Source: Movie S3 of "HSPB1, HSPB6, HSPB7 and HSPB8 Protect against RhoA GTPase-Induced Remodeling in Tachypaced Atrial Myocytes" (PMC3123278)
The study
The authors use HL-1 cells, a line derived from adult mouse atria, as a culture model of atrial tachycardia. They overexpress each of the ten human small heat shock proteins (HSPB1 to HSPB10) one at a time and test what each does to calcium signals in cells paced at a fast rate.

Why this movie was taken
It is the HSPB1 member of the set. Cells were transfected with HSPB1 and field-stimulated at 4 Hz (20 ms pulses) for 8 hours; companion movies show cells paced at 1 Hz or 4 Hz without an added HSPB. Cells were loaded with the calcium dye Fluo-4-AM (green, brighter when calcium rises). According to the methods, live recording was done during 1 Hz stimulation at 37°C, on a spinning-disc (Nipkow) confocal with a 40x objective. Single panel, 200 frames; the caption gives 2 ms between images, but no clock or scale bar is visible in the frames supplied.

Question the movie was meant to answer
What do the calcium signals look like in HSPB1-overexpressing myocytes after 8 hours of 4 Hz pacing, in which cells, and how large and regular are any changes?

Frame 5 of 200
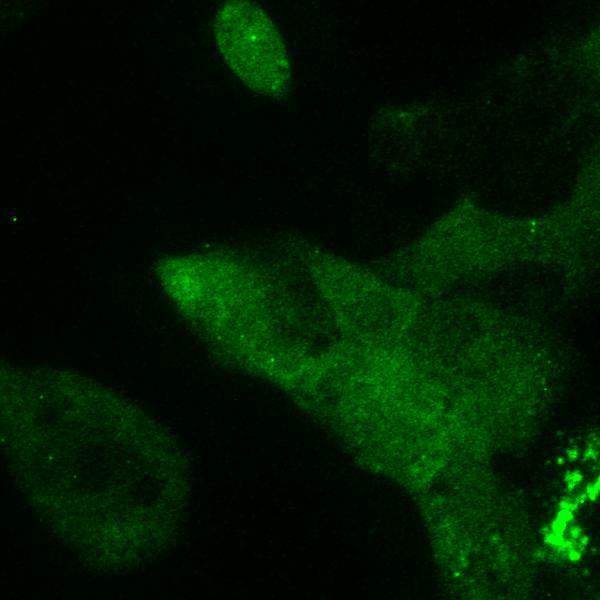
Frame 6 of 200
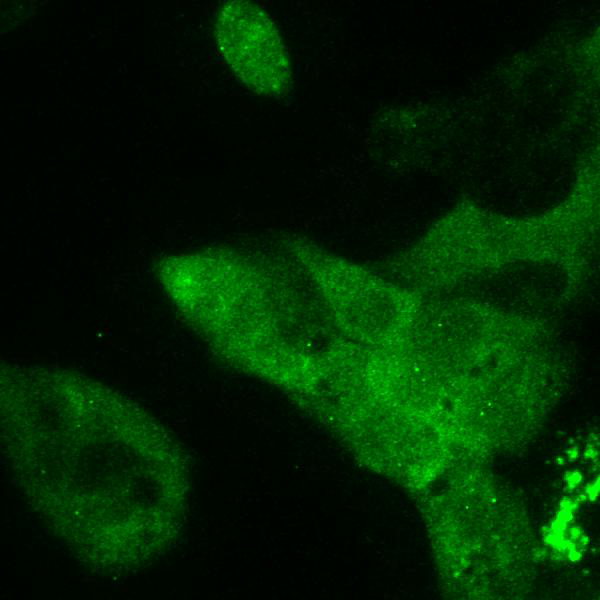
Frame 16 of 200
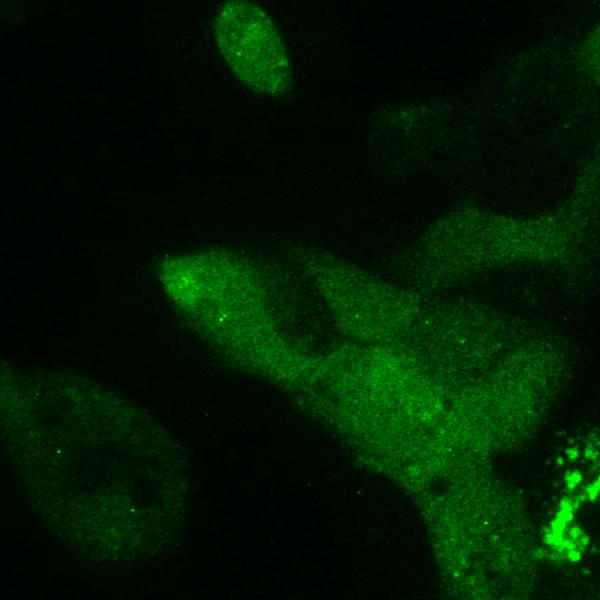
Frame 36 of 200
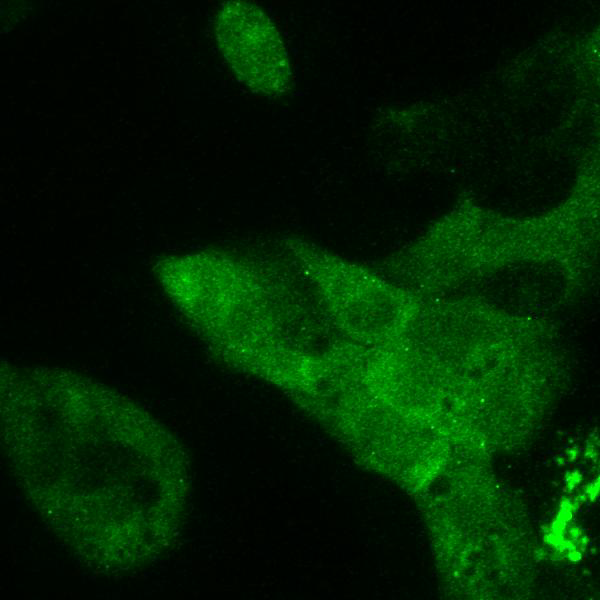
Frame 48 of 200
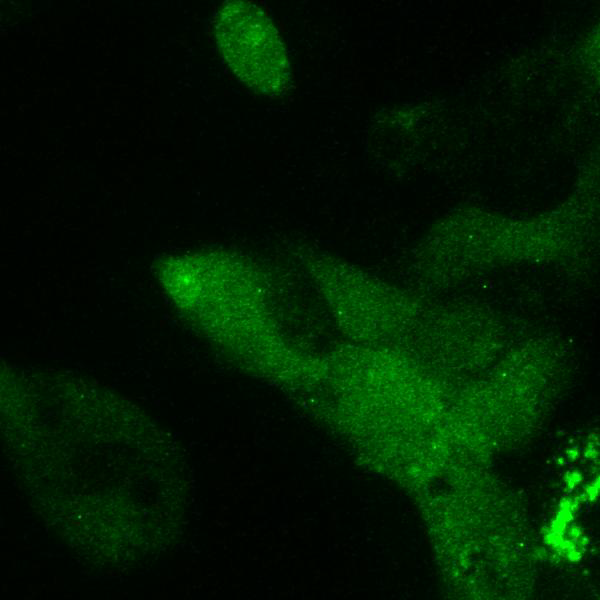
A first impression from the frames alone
Nuclei lag the cytoplasm on every beat, so the cluster's slow 'clearance' may be largely nuclear. Seen: at each upstroke (6, 36, 66, 96-97, 127, 156, 187) cytoplasm rings a dim rounded area in the wedge-shaped cell. That area blends in several frames later. In the core, bright bands dominate the upstroke, then fade to leave a smooth rounded glow that lasts most of the cycle (12-18, 46-52, 103-105, 165-171). Known: nuclear calcium in cardiomyocytes often rises late and decays slowly, mainly by diffusion through nuclear pores. Inference: the slow decay attributed to SERCA and the exchanger in the core may mix fast cytosol with slow nuclei, so whole-region traces would understate cytosolic recovery. At 4 Hz, nuclear transients could fuse while cytosolic ones remain partly separate, giving gene regulation a sustained calcium signal during tachycardia. The lag is secure, but the core being nuclear and the fusion at 4 Hz are not.

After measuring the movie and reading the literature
Nuclear calcium lags the cytoplasm each heartbeat
In this movie of paced atrial-type heart cells, ten oval spots that are probably nuclei peak slightly later and stay bright nearly twice as long as their surroundings on every beat measured, a known behaviour that explains only a small part of the slow calcium recovery in the cell cluster.

What could not be tested comes first: there is no nuclear stain and no recording at 4 Hz, so neither the identity of the ovals nor fusion at fast rates can be settled here.

The cells beat once every 30 frames. Recording was at 1 Hz, so a frame lasts about 33 ms, not the captioned 2 ms. A four-frame flicker was removed using a cell that does not beat.

The observation holds. In the wedge-shaped cell, a rounded area is dimmer than its surroundings at the upstroke (ratio 0.86), evens out four frames later and is then brighter (1.24). It peaks about 45 ms later and falls to half in about 420 ms against 245 ms. Spots found on odd beats were slower on even beats in 15 of 15 cases, but two barely differed. Ten spots that I picked from these were slower on 60 of 60 spot-beats, by 173 ms on average. As a fairer test I chose spots only by their late rise: 14 of 14 decayed more slowly on other beats, 10 beyond what random patches give. Two of these 14 showed no real difference, two did not peak later, and five did not have a smaller relative rise. The delay in half-rise is about 8 ms, well below one frame.

The 1 Hz control shows the same (10 of 10 slower, 7 beyond chance), so neither HSPB1 nor fast pacing is needed. HSPB7 (8 of 8, but 3 beyond chance) and HSPB6 (7 of 11, 4 beyond chance) are weaker. The 4 Hz control (2 of 30 beyond chance) and HSPB2 (0 of 15) have small transients and decide nothing.

Nuclei are the likely identity, from shape and the bright ring around them. The larger inferences do not stand. Removing slow spots from the cluster's core shortens its half-decay only from 349 to 304-322 ms, whatever margin is taken, and rise-selected spots change it even less. Nuclei contribute, but the core is not slow mainly because of them, unless much out-of-focus nuclear light remains. Adding the measured beat at 4 Hz intervals gives core ripples of 0.58 in ovals and 0.66 outside, with a higher floor in ovals: a difference of degree.

In the source paper, the four figures with calcium data (1, 3, 6, S1) give F/F0 traces and amplitudes only. The lag itself is established: PMC4405540 reports it with the same dye at 1 Hz, and PMC6373492, PMC10705675 and PMC9527904 extend it. A model in PMC3944219 predicts no obvious nuclear excess in diastole up to 2 Hz. The finding is real and ordinary.

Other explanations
Lateral motion or focus change: about 3%. Shift at most 0.5 pixel; axial motion not directly excluded.
Flicker: under 1%; removed, and oval/ring ratios are immune.
Noise picked by selection: about 2% for this movie as a whole, but likely for individual spots and for S2 and S4. Rise-only selection predicts decay on other beats.
Fluo-4 behaving differently in nuclei (affinity, saturation): 15-20% as a contributor; it does not easily give a later peak. Not testable here.
Thick or ER-rich cell centres rather than nuclei: about 8%; no stain.
Inward spread of the atrial calcium wave: about 10% as a contributor to the rise lag; does not explain slow decay with oval borders.
Core slow mainly because its cytoplasm is slow: about 75%; for, 304-322 ms left after spot removal against 235 ms movie-wide tile median; against, unresolved out-of-focus nuclei.

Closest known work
Nearest: PMC4405540 (opened in passages): neonatal mouse ventricular myocytes, Fluo-4 AM, 1 Hz; nuclear transients have later peak and slower half-decline than cytoplasm, attributed to passive pore diffusion. Same dye, rate and result; cell type differs, and it also used nucleus-targeted sensors. There, Fluo-4 amplitudes did not differ between compartments, unlike the wedge cell here.
PMC6373492 (opened): rat ventricular, Fluo-4, 1 Hz; nuclear peak 182 vs 40 ms, slower decay; slow nuclear decay said to raise diastolic nuclear calcium between beats.
PMC10705675 (opened): adult rat cells; nuclear transients delayed with much slower decay (ventricular); atrial amplitude 3.2 cytosol vs 1.4 nucleus at 0.5 Hz.
PMC9527904 (opened): cytoplasm and nucleus against pacing frequency, mouse ventricular; disproportionate nuclear rise in failing cells.
PMC3944219 (opened): review and model; atrial nuclear onset further delayed; nuclear relaxation slower; but the model predicts no obvious nucleus-cytosol difference in diastolic level to 2 Hz, which speaks against selective accumulation.
Kim 2010 Mol Cells (nuclear Ca in HL-1 cells) seen only as a citation in a check, not opened.
Left as new: only the measurement in this HL-1 movie.

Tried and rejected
Flicker and lateral motion as causes. 'Core clearance largely nuclear' (349 to 304-322 ms on removal). Selective fusion at 4 Hz (ripple 0.58 vs 0.66). Need for HSPB1 or tachypacing (present in 1 Hz control). My own earlier claim that the lag is clear in three other movies: narrowed to one clear and two weak after the rise-only test. The claim of one or two spots per cell was dropped because cells were not counted. Automatic spots in S2 and S4 treated as noise. Side lead left aside: slower decay in the 4 Hz control (tile median 371 ms vs 250 in 1 Hz control and 235 in HSPB1); one field each and weak signal.

